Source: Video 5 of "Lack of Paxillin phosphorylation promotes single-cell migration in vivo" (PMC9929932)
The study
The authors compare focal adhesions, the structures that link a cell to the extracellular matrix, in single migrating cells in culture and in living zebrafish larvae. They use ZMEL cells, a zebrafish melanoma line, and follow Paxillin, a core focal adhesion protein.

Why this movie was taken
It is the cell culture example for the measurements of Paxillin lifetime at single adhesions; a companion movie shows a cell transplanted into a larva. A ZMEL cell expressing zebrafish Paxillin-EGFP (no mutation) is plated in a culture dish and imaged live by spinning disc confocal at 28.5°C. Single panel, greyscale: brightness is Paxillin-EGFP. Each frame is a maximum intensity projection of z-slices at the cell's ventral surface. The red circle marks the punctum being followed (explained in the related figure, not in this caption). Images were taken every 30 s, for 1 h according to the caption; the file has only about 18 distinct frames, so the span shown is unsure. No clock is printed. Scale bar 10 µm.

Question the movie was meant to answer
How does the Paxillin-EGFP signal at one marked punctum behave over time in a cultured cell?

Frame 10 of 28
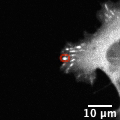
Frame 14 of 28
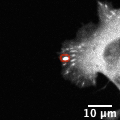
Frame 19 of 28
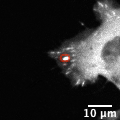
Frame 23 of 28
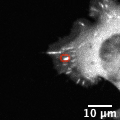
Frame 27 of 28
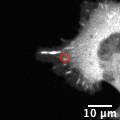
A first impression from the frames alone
A faint process or spot outside the edge marks the axis of the long adhesion line well before the line assembles. Seen: at frames 7 and 9 a very faint Paxillin speck lies just beyond the tip, and at frame 14 a short spike leaves the edge at nearly the same level. The lobe (frames 16-17), the pointed tip (19-20) and the ~8 µm adhesion line (23-27) then form along that level. At frames 21-23 faint signal again extends beyond the bright line before a new bright streak fills it at frames 24-27. Known: filopodia can carry shaft adhesions that advancing lamellipodia overrun. Inference: a filopodium or fibre may have set the axis, so the line would be a series of shaft adhesions on one bundle rather than independent lamellipodial adhesions that merged. The early specks are close to noise.

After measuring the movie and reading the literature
Thin finger precedes a long adhesion, as known
In one cultured fish melanoma cell, a faint thin finger ahead of the edge lies on the line where, about three minutes later, the cell advances and builds a long adhesion, a sequence already described in fibroblasts.

What could not be tested comes first. This cell carries no actin or membrane marker, so calling the thin process a filopodium, and saying that it guides the adhesion, are inferences. The sequence is counted on one axis in one cell.

The observation itself holds. At frame 7 a speck of 33 grey levels stands 1.3 µm beyond the edge, on a background of 4.3 ± 1.1, with a dim bridge to the cell. The published figure shows it too, at 2 minutes. A faint shaft is there at frame 9 and a short spike at frame 14. At frames 10 and 13 the axis cannot be told from noise, so one unbroken process is not shown. Vertical position agrees within 0.23 µm from the speck to the bright line of frames 24-27, and neighbouring adhesions stay fixed. A second thin extension at frames 21-23 is then filled by a bright streak.

The interpretation is partly supported. Of eight external tracks later covered by the cell, four lay where strong adhesions appeared and four did not. Asked the other way, 9 of 11 later adhesions had thin external signal beforehand, against 26% of control pixels; but two of the nine are this one axis, and the detector cannot separate filopodia from thin lamella. So spikes are frequent forerunners here, not reliable predictors. The line also begins as separate beads behind a lobe, with no signal above noise ahead of the edge at frames 16-19, which suits merging lamellipodial adhesions.

None of four other movies repeats the full sequence. The in vivo Lifeact movie shows Paxillin on actin-rich spikes, which makes filopodia plausible; the in vitro FRAP movie shows new puncta in a lobe with no spike seen. The in vivo FRAP movie shows no comparable advance in the frames sampled.

The paper shows the speck, tip and line in Fig. 2C but discusses only the circled punctum. Figures 1F, S1C and S3B show Paxillin in related cells but no such sequence.

The behaviour is known. Hu and colleagues describe a cluster near a filopodium tip, advance of the edge along the shaft, lengthening, overrunning and maturation, and cite the Paxillin case in fish fibroblasts. The cited papers could not be opened. Only the cell type is new. I put 0.7 on a filopodium-type shaft adhesion for the late line and 0.5 on the early process having helped set its axis. Many cells with an actin marker, scored blind, would decide it.

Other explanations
1. Coincidence among common spikes, for the early speck (about 0.3). FOR: 4 of 8 covered tracks predicted nothing: y=57 (frames 13-14), y=65-68 (17-24), (62,73) and (67,80). The last was covered only at frame 27, so had little time. The upper speck counted as a success was only in the top 5-9% of controls. AGAINST: tight axis match; 9 of 11 converse result.
2. Retraction fibre or fixed extracellular fibre (about 0.1). FOR: a straight fixed axis fits, and no marker separates them. AGAINST: frame 6 shows nothing there, although a fibre without Paxillin would be invisible.
3. Separate lamellipodial adhesions that merged (about 0.2 for the late line). FOR: beads form behind a lobe in frames 16-20, and the strip ahead of the edge is within noise at frames 16-19. V3 shows new puncta in a lobe with no spike seen. AGAINST: the thin extension of frames 21-23 precedes the distal streak.
4. Noise or compression (under 0.03 for frame 7). AGAINST: visible in Fig. 2C at 2 min. The black annotation arrow at frames 19-20 lies off the axis.
5. Drift. AGAINST: neighbouring adhesions stay fixed.
Rivals 1 and 3 concern different parts, so these numbers do not sum to one.

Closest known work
PMC4167701 (Hu, Wehrle-Haller and Vogel 2014), opened, passages read. SAME: a cluster near a filopodium tip, lamellipodial advance along the shaft, rapid lengthening along the filopodial axis, overrunning, then maturation; adhesions overrun without a pause fail. Its introduction states that filopodial adhesion sites often direct later adhesions, and that Paxillin recruitment in fish fibroblast filopodia coincides with lamellipodial advance (citing Nemethova 2008). DIFFERS: β3-integrin in rat fibroblasts spreading on fibronectin, many events and markers; here Paxillin in one zebrafish melanoma cell. What is left as new is only the cell type.
PMC2290848 (Nemethova 2008), PMC1635363 (Partridge and Marcantonio 2006), PMC2900617 (Schäfer 2010): tried, not in the open collection; known only through Hu et al.
PMC5651867 and PMC6345628, PMC9418690: seen only as search abstracts or openings.

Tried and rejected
Noise, drift, duplicates and the annotation arrow as causes of the match. 'Every spike predicts an adhesion': 4 of 8 did not. My first report said 3 of 7; it had left out the track at (67,80), covered at frame 27 with contrast 6. 'Every adhesion needs a spike': 2 of 11 had none. A permutation p-value was not claimed, because pixels are correlated and the axis was chosen after the fact. V3 and V1 as repeats and V4, where sampled frames show no comparable advance.

